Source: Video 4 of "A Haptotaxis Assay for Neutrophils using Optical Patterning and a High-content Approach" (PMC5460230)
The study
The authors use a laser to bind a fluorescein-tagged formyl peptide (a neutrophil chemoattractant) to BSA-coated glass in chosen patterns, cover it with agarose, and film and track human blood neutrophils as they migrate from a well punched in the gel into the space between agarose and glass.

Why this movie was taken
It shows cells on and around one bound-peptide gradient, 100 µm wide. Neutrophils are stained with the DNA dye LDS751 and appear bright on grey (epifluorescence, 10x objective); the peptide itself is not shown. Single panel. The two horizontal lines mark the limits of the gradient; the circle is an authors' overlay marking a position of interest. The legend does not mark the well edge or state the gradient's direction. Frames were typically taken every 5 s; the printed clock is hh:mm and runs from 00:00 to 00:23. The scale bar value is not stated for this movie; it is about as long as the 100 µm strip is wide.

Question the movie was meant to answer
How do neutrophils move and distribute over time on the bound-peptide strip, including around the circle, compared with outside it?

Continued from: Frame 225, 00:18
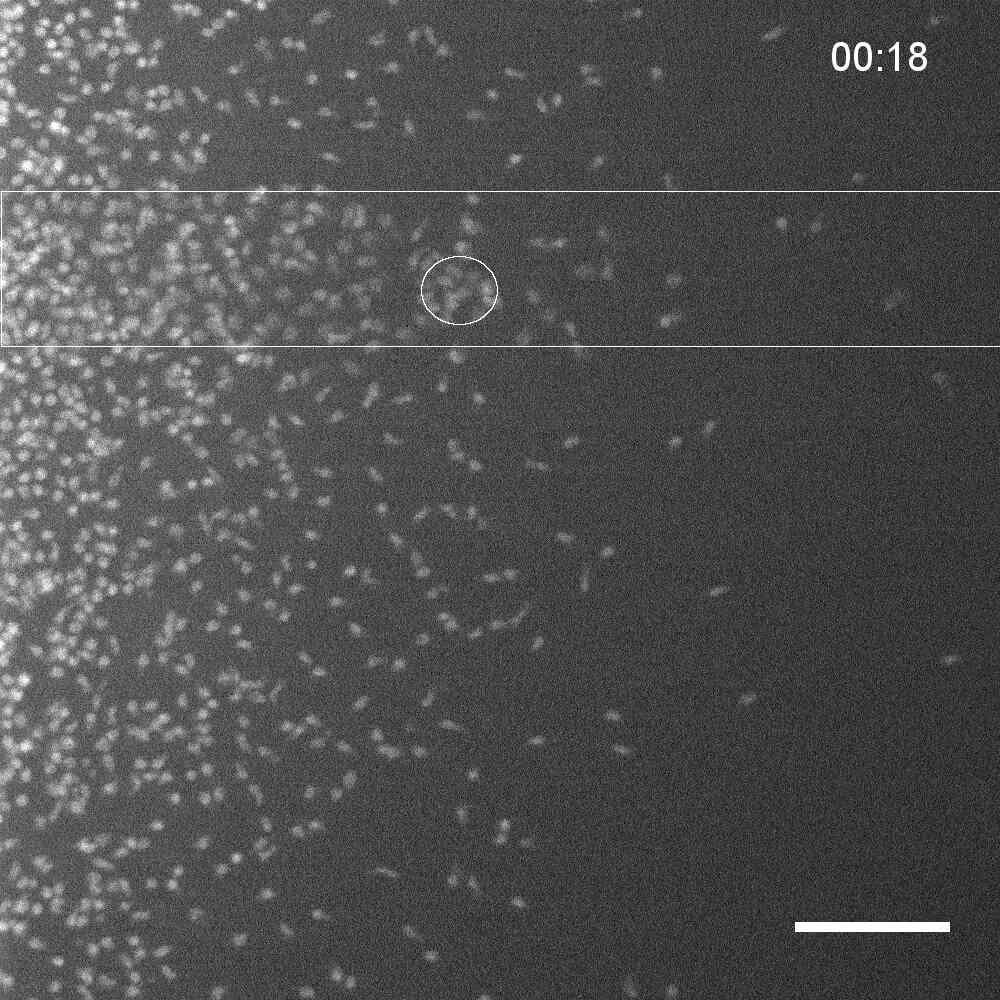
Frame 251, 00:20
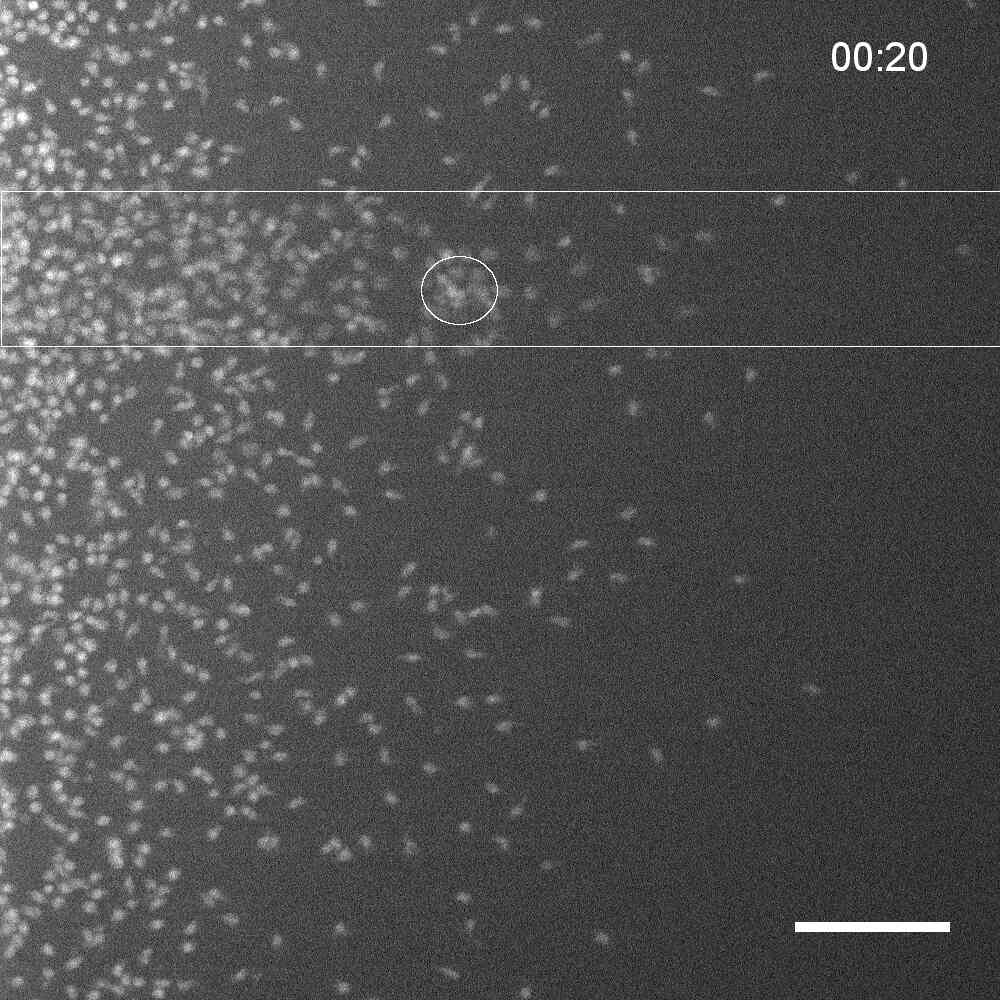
The neutrophils remain tightly packed around the circle while the cells beyond it fan out, so retention is concentrating cells without holding each one. About nine dim, overlapping cells fill the circle, hardly more than at 00:18, others line its upper and lower sides, and new arrivals straddle the upper border nearby. Inflow and loss at the circle are therefore near balance. Beyond the circle, the leading fringe of the strip group moves out by roughly 20 µm, and the nearer upper pioneer crosses the border to join it, heading inward and back toward the crowd.

The borders still leak. Of the two far strip cells, one appears to cross out through the upper border, travelling about 39 µm, while the other stops just inside it. The farthest strip cell runs about 55 µm outward, so adhesion does not slow every cell.

Below, one leader moves about 43 µm outward and toward the strip, but another runs about 41 µm nearly parallel. Roughly six cells also gather into a knot some 60 µm outside the lower border. Mutual attraction, perhaps through LTB4, could cause this, though chance crowding is possible.

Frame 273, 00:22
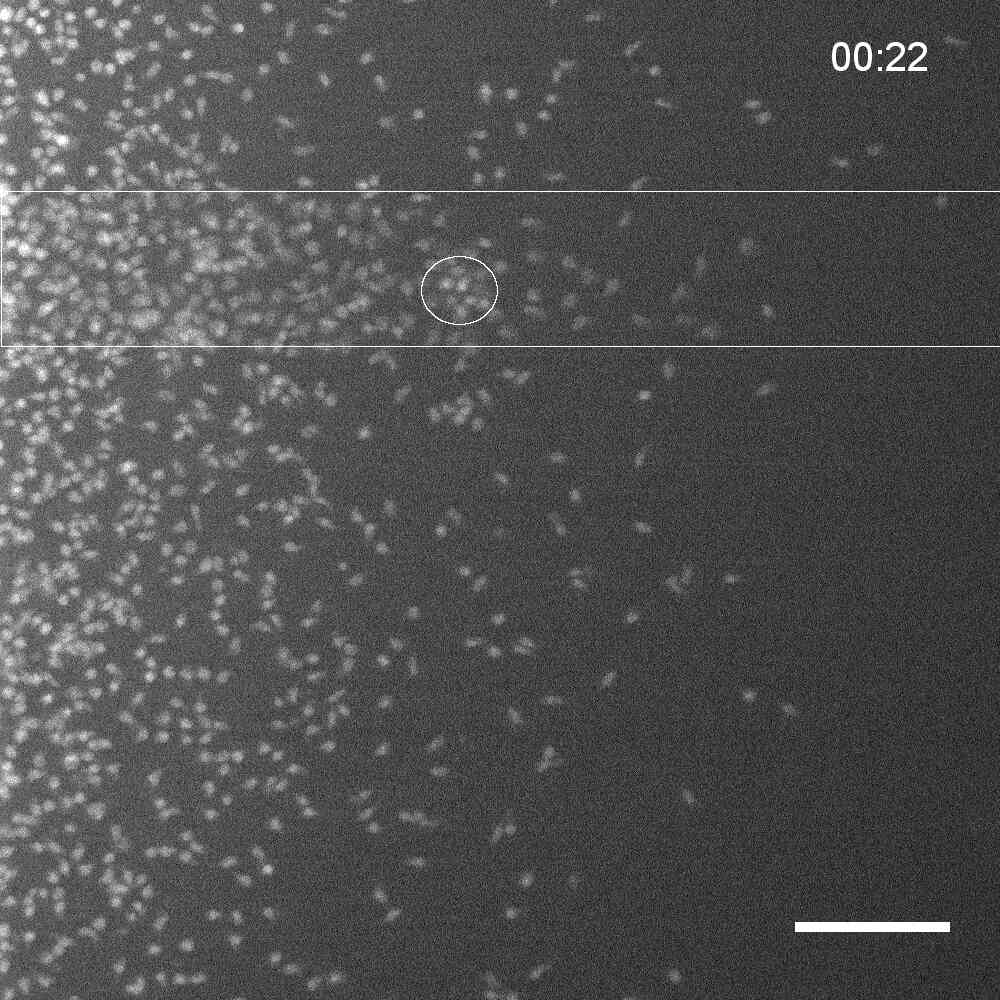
The neutrophils on the strip now form a denser, still loose population whose outer fringe is pushing on, while most cells behind it move only about 4 µm per minute; retention slows them without stopping them. The packed region nearer the source has almost closed its gap to the circle, about nine or ten cells remain inside, and the group beyond grows from roughly ten to fifteen or more, with its leading fringe about 30 to 40 µm farther out. Side entry contributes: one lower leader appears to cross in, and one cell waiting above the upper border enters far ahead.

The knot below the strip persists and ends about 20 µm closer to it, so mutual attraction and the strip's pull may combine. Above the circle, a loose file points toward the upper border, fitting LTB4 relay, though similar files and arcs form well away from peptide.

Exchange remains two-way. One far cell leaves through the upper border, the farthest strip cell runs out of the field, and an outside leader reverses by about 20 µm. Recruitment plus slow escape explains this better than haptotaxis in one direction.

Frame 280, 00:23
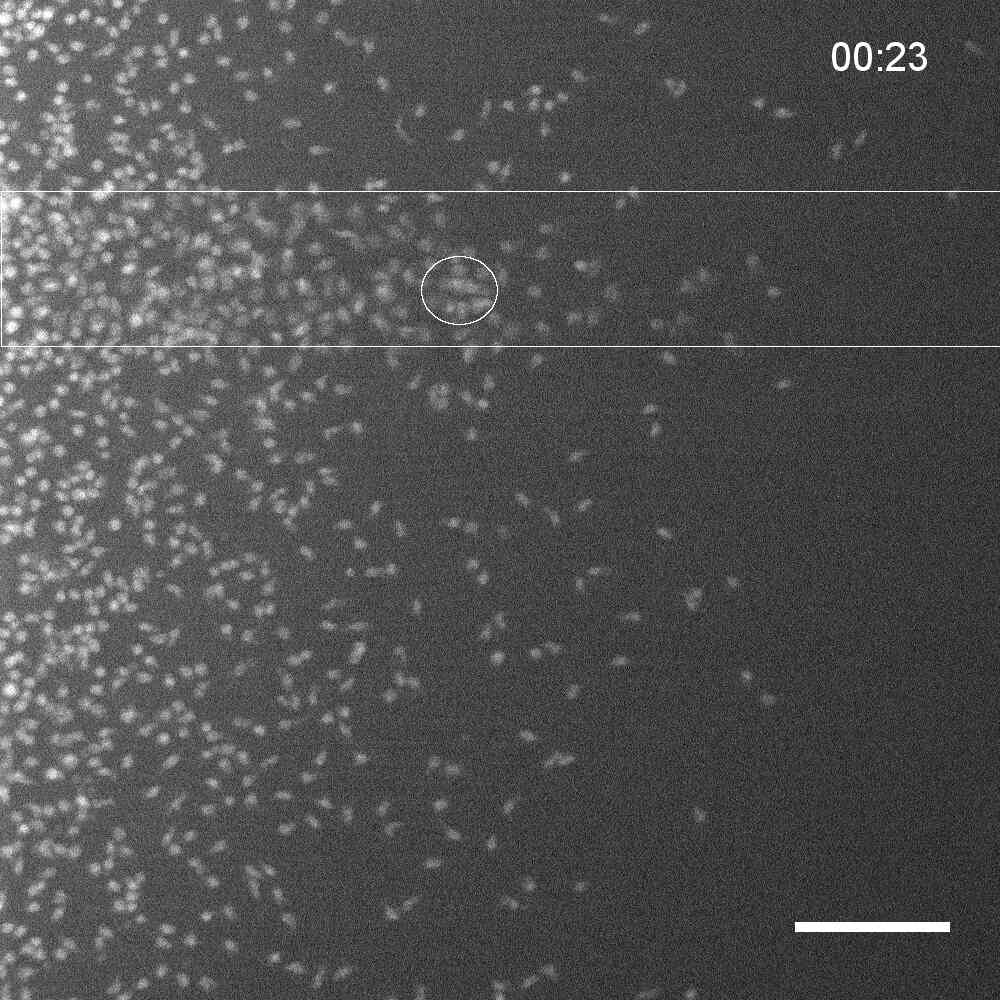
The neutrophils on the strip end the movie as a continuous, crowded population reaching past the circle, while the flanks at that distance hold only scattered cells. At the circle's distance the strip now holds about three times as many cells as an equal width of flank. Since the front began about level in both regions, the strip has gathered more cells, probably through entry from the sides and slow escape from adhesive contact.

In this last interval of under a minute, the cells inside the circle crowd together and overlap, with nine or ten still present. The roughly fifteen beyond gain little: the leading pair moves about 11 to 13 µm, mainly across the strip, and another reaches the lower border.

The knot below partly breaks up, leaving a tight ball of cells. Outside, some cells approach the strip while others turn away or back. Relay by LTB4 remains a guess. Strip cells drift toward the two borders in equal numbers here, so no one-way haptotaxis across the strip shows, but without the gradient's direction weak haptotaxis is not excluded.

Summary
Human neutrophils leave a dense source, presumably the well, and crawl singly beneath the agarose. FPR1 lets them sense formyl peptide; bound peptide can be read only by contact, and probably alters adhesion as well as polarity. At 00:00 the front is about level on and off the strip, so exploration needs no peptide. By 00:05 pioneers wander in mixed directions, and cells cross the strip's borders both ways. From 00:06 to about 00:13 neutrophils gather in the nearly empty circle, moving in from the crowd side and from both border sides. Strip cells often look dim and broad and move slowly, about 5 µm per minute against 13 outside, where the leaders run fastest. From about 00:06 on, outside cells within roughly 120 µm of the strip drift toward it from both flanks and many enter. By about 00:17 the circle holds nine or so cells and then stays near that number, while by 00:23 a crowded strip population reaches past it. Recruitment from the sides, clustering and slow escape together explain this best; some strip cells still run fast or leave.

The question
The movie answers this partly. Neutrophils become denser and reach farther as a crowd on the strip than on its flanks: the two are similar at 00:00. At the circle's distance they clearly differ by 00:08 (16 cells against 3 to 6 in an equal width of flank) and at 00:23 hold 25 against 6 to 10. The circle goes from empty at 00:00 to one cell at 00:05, four or five at 00:10, about nine at 00:17 and nine or ten at 00:23. Tracked border crossings ahead of the densest crowd run 43 in and 13 out. Strip cells often shuffle or turn across the strip, whereas many outside leaders move farther, mostly outward. Haptotaxis is not demonstrated. In the companion haptotaxis movie the gradient runs from line to line, so here it probably slopes across the strip; strip cells show no sustained drift toward one border, and near the circle they move toward the middle from both. The slope's sign is unstated, and a peptide-free strip, a reversed gradient and a uniform peptide strip are needed.

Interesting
First, outside cells turn toward the strip before touching it. Within about 120 µm of either border, and level with or beyond the circle, they drift toward it at about 3 to 5 µm per minute; farther out below the strip they do not. Shed peptide or LTB4 from strip cells could attract them; stimulated neutrophils release LTB4, which widens recruitment [PMC8262914]. The drift is moderately secure, though many single cells turn away; the cause is unknown. Test by blocking BLT1, measuring released fluorescent peptide, and comparing turning angles with a peptide-free strip.

Second, strip cells look dim and broad, and about nine in ten of 27 tracked entrants grew dimmer on average after crossing in. This could be FPR1-driven, integrin-dependent spreading; formyl peptide raises Mac-1-dependent neutrophil adhesion in other work [PMC13253667]. The change at the border makes uneven staining unlikely, but the few cells tracked leaving did not brighten, and focus or the laser-treated surface could contribute. Test with interference reflection imaging, focal stacks, FPR1 or β2-integrin blockade, and a strip of bound fluorescein alone.

Third, the circle's cluster forms ahead of the main strip front, separated by a gap (00:10). From 00:05 to 00:13 strip cells to either side of it close in at about 7 to 8 µm per minute, against 1 to 2 at the same position nearer the source; this bias fades later as the circle fills. Early arrivals may attract others, as in neutrophil swarms, which organise themselves largely through LTB4 [PMC7372224], with peptide stabilising the group. This is tentative: few cells contribute, and temporary knots, files and arcs also form off the strip. Test by comparing clusters with simulated random walks, with and without LTB4 blockade.

